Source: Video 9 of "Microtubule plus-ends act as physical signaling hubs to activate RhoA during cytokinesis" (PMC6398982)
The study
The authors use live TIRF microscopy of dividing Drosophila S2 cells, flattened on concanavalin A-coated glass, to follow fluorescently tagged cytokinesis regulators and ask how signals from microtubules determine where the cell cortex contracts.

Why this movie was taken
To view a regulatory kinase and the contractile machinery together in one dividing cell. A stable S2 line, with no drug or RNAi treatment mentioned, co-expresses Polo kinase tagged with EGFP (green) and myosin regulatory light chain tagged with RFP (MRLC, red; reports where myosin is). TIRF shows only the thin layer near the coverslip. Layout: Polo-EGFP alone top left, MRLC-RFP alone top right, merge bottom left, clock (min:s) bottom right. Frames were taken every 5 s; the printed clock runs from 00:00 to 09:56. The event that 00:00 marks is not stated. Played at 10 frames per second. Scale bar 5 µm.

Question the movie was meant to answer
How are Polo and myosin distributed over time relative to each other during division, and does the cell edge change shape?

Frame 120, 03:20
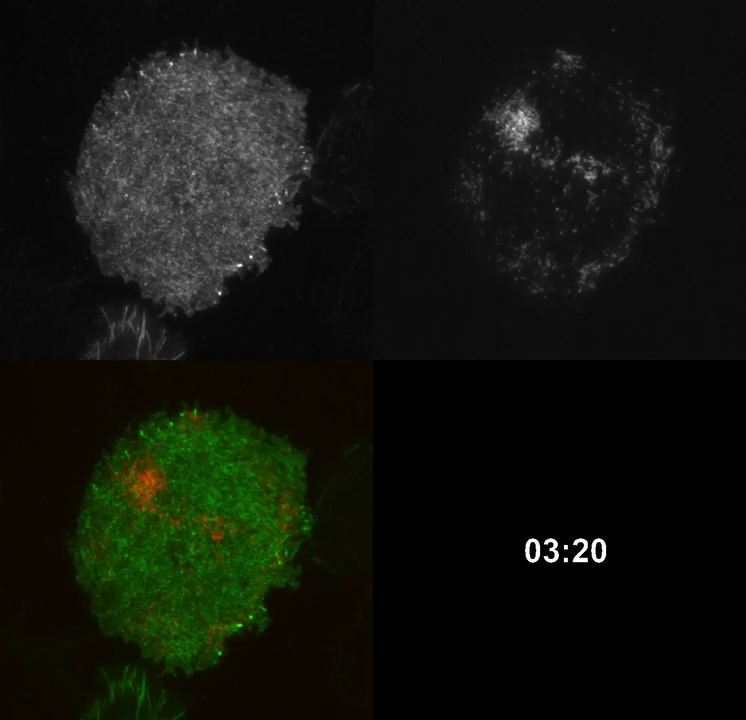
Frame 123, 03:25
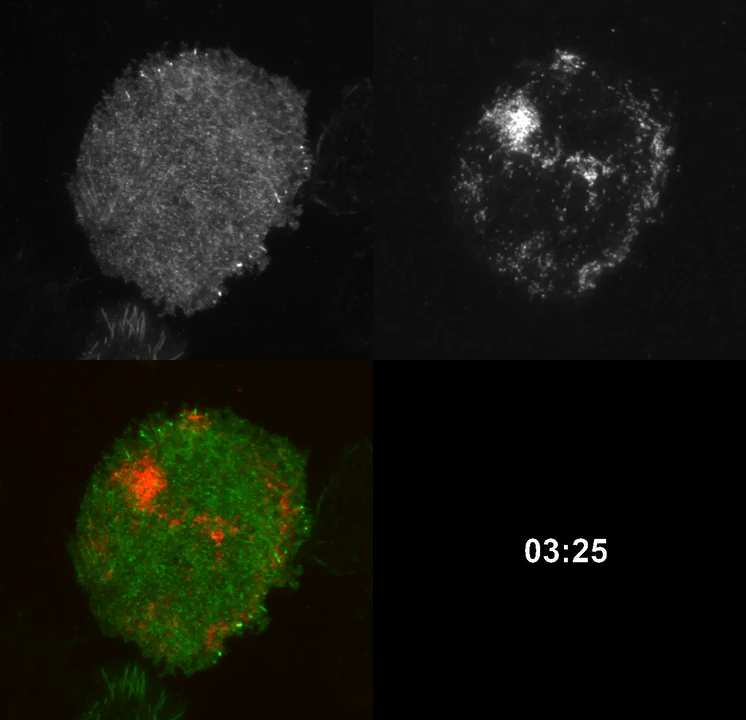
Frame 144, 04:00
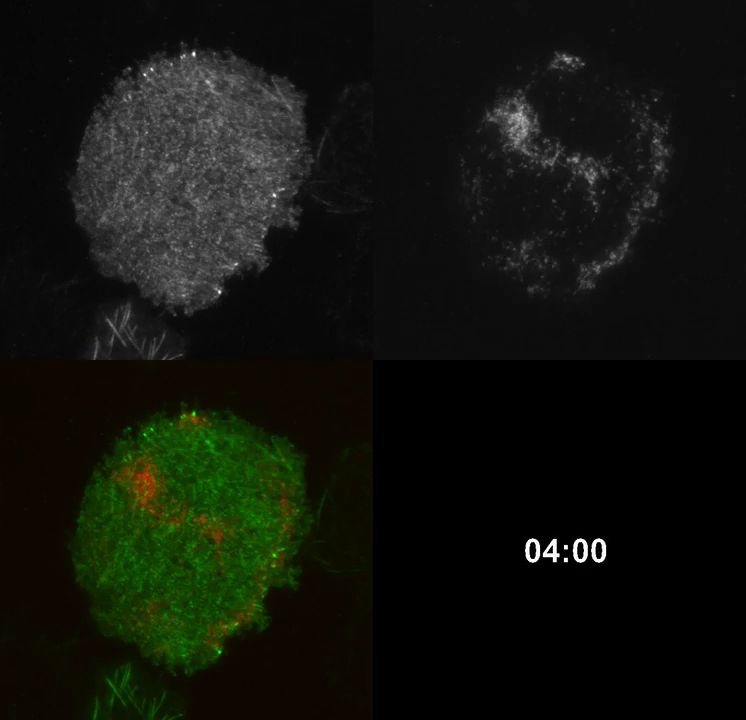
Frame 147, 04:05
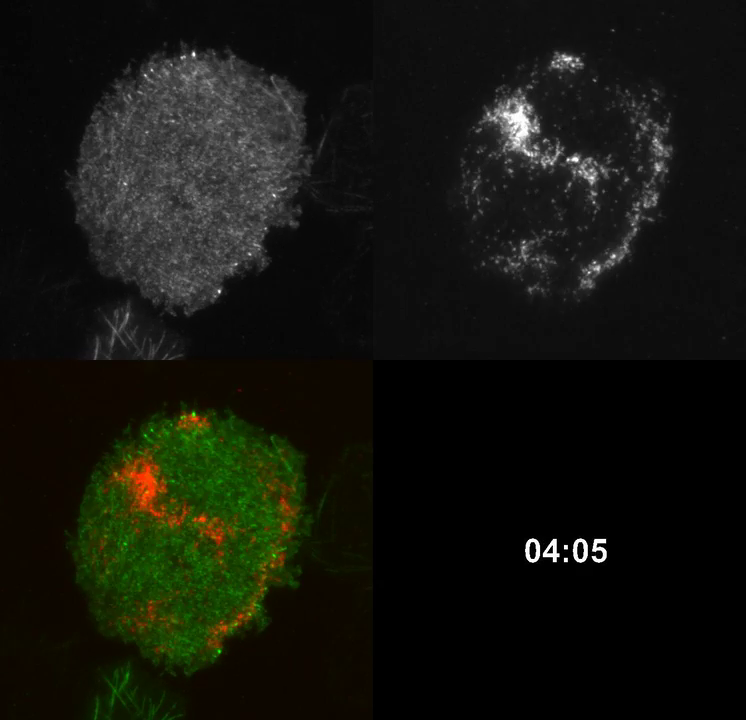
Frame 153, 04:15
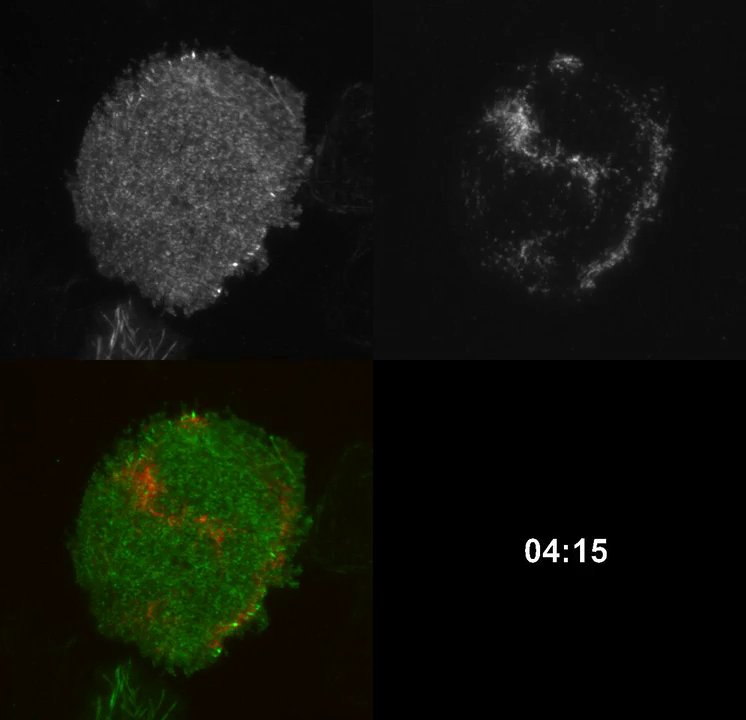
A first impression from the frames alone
A long-lived myosin bridge assembles away from the edge without local Polo enrichment. In the frames, MRLC puncta fill the space between the patch and the central cluster from about 02:55. They form a nearly continuous band by about 04:00, which persists to 09:56. Polo becomes bright at two stretches of margin but is not visibly enriched along this band. It is known that Rho1 and myosin can be activated at the equatorial cortex by midzone signals. Inference: the adherent equator either receives the signal from above without Polo-loaded tips, or keeps myosin after an earlier signal. Edge and basal myosin may therefore follow different rules in the same cell.

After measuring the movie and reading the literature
A basal myosin band forms without Polo enrichment
In one dividing fly cell, a lasting band of myosin builds in place on the glass-facing surface without the strong Polo signal that accompanies myosin at the cell's edge, a pattern visible in the paper's own figure and expected from its two-signal model.

What is missing comes first. Only one cell in the movies I opened shows myosin with Polo, it carries no microtubule or Rho marker, and no drug or RNAi is combined with myosin. Cause cannot be tested.

What is seen is clear. Myosin first forms a broad, patchy ring on the glass-facing cortex, which fades to a dense patch. From about 2 min puncta appear near the patch and at the cell centre, then join into a band that lasts to the end. Myosin texture in patch and bridge hardly moves, while the same tracking detects inward movement of the edge arc; the band is therefore assembled in place. From 3 to 8 min Polo on the band is 0.95-0.97 of its flanks although myosin is about sevenfold higher. At the right margin Polo and myosin rise together.

Several measurements limit this. Polo becomes 6.5% higher on the band after 8 min. Before 4 min there are more bright Polo detections than expected, 24 against 13, mostly two faint stationary spots, one of them preceding myosin. Mean Polo at the edge is not raised early either, so the early contrast rests on spots and percentiles. Sparse tip landings are not excluded.

The best explanation is the ordinary equatorial zone seen from below. Video 8 has a Rhotekin band of the same geometry with little added Polo, though the two correlate positively inside the cell. Video 7 develops a band between the asters, and the MKLP1-depleted cell does not. The paper reports midzone RhoA in 19 of 21 EB1-depleted cells lacking tip RhoA, but the single EB1 movie I measured was inconclusive. Fig. 1F shows a different cell with Polo clearly along the basal equator, and Fig. 1A,B show centralspindlin there. A Polo-free basal equator is thus not a rule, and centralspindlin contact may be hidden here.

The first reader's observation stands for one cell. 'Signal from above' is plausible; 'kept after an earlier signal' suits the patch but not the bridge, which was dark and filled; 'different rules' at edge and base is untested.

Fig. 2F pictures this very cell, bridge included, without comment, and the Discussion already proposes contact and distance signals working together on RhoA and myosin. What remains new is a measurement in one cell: a modest, unsurprising case. Imaging MRLC with centralspindlin, and after EB1 loss, would decide it.

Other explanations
1. Sparse or brief Polo-loaded tips land before myosin (0.15). For: excess detections 24 vs 13; two persistent spots in the core vs five in an interior about seven times larger; one precedes myosin. Against: n of two spots; spots brighter than 0.8 are 0-0.04 per 1000 px per image in the bridge vs 0.41-1.22 at the right rim. Not excluded.
2. Ventral midzone/satellite contact (0.25, counted within the best explanation). For: Figs 1A,B,F and 4A; late 6.5% Polo rise. Against: that rise follows myosin by 4-5 min and spot counts rise across the interior.
3. Flow or remnant of the early myosin ring (0.05 for the bridge). For: the patch is a remnant and its adjacent segment fills early. Against: no measurable flow, with a working control, and no matching patch loss during the first rise.
4. Artefact or other (0.05). MRLC flicker was excluded; Polo in the same footprint is flat.

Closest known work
Nearest opened: PMC6398982 (source). Same cell pictured and the same two-signal explanation, documented for Rho; left as new is only the measurement that basal myosin in this one cell assembles in place without Polo enrichment for about 5 min. PMC1762308 (opened, passages): S2 equatorial myosin needs RLC phosphorylation downstream of Rho1/Rok; Polo and TIRF not found in it. PMC4029619 (opened, passages): spermatocyte myosin concentrates at the equator after peripheral microtubule contact, independent of centralspindlin; different cell and view. PMC2680336, PMC5673306: abstracts only, not opened. Vale, Spudich and Griffis 2009 is a lead from memory, not returned by search and unchecked.

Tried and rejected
Flow or growth from the patch: no displacement found, control passed; my earlier 'centre fills first' was too simple, since the near-patch segment fills first. Mean Polo as an early test: insensitive. Repeated tip landings: weak, threshold-dependent excess, not excluded. BI 2536 and EB1-RNAi movies as controls: inconclusive. The upper patch's late Polo rise to about 1.4x is set aside because the Polo arc moves onto it. Tests the claim needs but cannot be run here: MRLC with tubulin or centralspindlin, MRLC after EB1 loss, MRLC with Polo inhibitor.

